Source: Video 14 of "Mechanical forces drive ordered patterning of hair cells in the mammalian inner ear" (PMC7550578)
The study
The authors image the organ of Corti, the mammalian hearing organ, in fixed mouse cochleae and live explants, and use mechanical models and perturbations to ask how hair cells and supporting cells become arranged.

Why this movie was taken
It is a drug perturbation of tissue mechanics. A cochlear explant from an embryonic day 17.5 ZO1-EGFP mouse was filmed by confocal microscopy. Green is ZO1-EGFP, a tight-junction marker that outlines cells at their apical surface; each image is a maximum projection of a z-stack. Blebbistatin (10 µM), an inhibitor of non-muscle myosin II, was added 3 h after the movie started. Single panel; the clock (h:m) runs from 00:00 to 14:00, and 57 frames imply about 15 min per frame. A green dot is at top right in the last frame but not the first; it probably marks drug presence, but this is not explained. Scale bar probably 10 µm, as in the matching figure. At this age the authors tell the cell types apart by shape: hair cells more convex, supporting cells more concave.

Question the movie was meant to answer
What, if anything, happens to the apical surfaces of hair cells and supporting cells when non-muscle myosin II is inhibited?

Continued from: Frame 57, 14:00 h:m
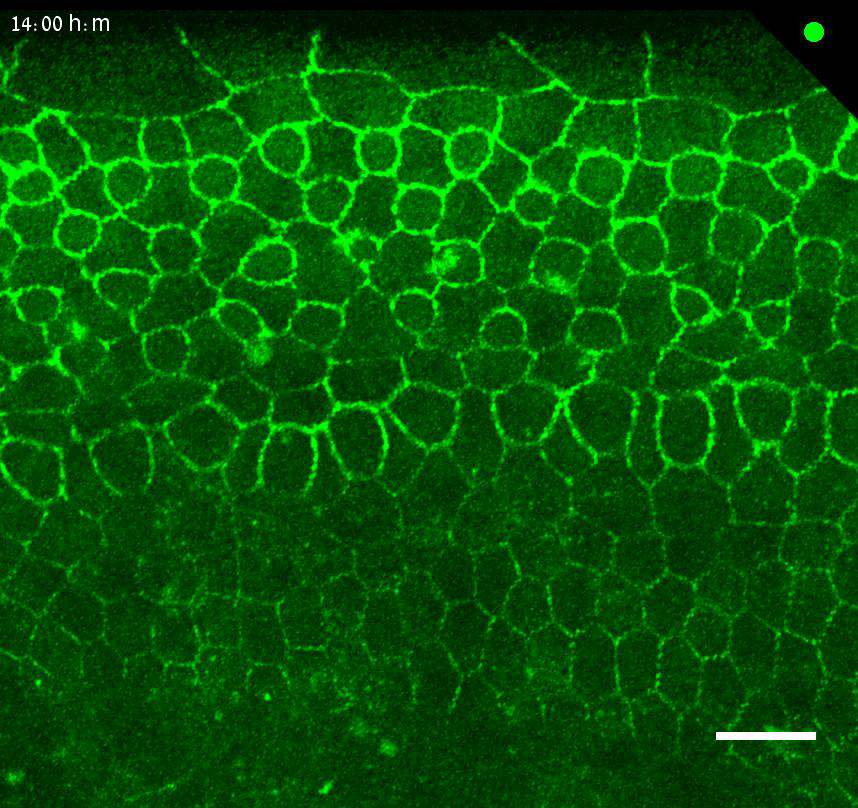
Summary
The organ of Corti seals convex hair cells among concave supporting cells through tight junctions, outlined here by ZO1-EGFP. Cell shape reflects a balance between junctional tension, which myosin II helps generate, and each cell's resistance to deformation. From 00:00 to 03:00, before drug, lateral cells (probably Hensen's cells) slid along the sensory band at about 3 µm per hour, exchanging contacts without visible breaks in ZO1. The outer hair cell region spread slightly, but hair cells kept a steady share of it, close to 60%.

After blebbistatin the share falls steadily: about 55% at 03:15, 50% at 06:45, 46% at 08:00, 43% at 09:15, 35% at 13:15 and 31% at 14:00. Supporting cells broaden first, while hair cell area holds; hair cells then shrink between about 09:15 and 14:00. Third-row spacing along the organ rises from about 8.5 to 9.5 µm, and the band widens more across the organ than along it. Lateral cells' junctions kinked transiently (about 05:30–06:45), and their sliding slowed. The ZO1 network stays largely continuous and the rows recognisable.

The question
Answered for this explant, less surely for cause. Followed cell by cell from 03:15 to 14:00, supporting cells among the outer hair cells roughly double their apical area (about 280 to 600 µm² in one patch), while the hair cells there lose about a fifth and round up. First-row outer hair cells shrink most, from a median of about 24 to 14 µm²; third-row cells change little and unevenly; inner hair cells do not shrink (about 29 µm² at 03:00, 33 at 14:00). Tilt affects both cell types alike, so it cannot explain the changed share. The result fits supporting cells losing contractile resistance to expansion. In another explant movie from this study, with no drug marked, hair cells kept about 79% of the surface for nearly ten hours. That argues against simple time in culture, but its hair cells are larger and more tightly packed, so it is not a matched control. Dependence on myosin II needs vehicle-treated explants.

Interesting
1. Lateral cells slide past the sensory band, and sliding slows after blebbistatin. Junction feet slip past third-row hair cells at about 3 µm per hour before drug, about 2 until 05:45, then under 1 on average, with a brief spurt after 09:00. In the movie with no drug marked, a lateral cell slid about 30 µm in 9.75 h, and still about 2 µm per hour at the end. Myosin II may power much of the shear; the slowing is fairly certain, its cause is not. Washout, and laser cuts lateral to the band with and without drug, would test it.

2. The fairly flat border between inner hair cells and pillar cells becomes more scalloped, visibly at 14:00. Myosin-dependent tension may keep it straight, but the movie with no drug marked also has rounded inner hair cell edges, so scalloping alone does not prove lost tension. Junction ablation before and after drug would measure it.

3. One second-row hair cell loses more than half its area, from about 21 µm² before drug to 8 at 14:00. It is already smaller by about 08:45 and shrinks fastest at the end. It could be extruding or being squeezed. The shrinkage is fairly certain, its fate unknown. Longer z-resolved imaging with hair cell and caspase reporters, in treated and untreated explants, would distinguish these.

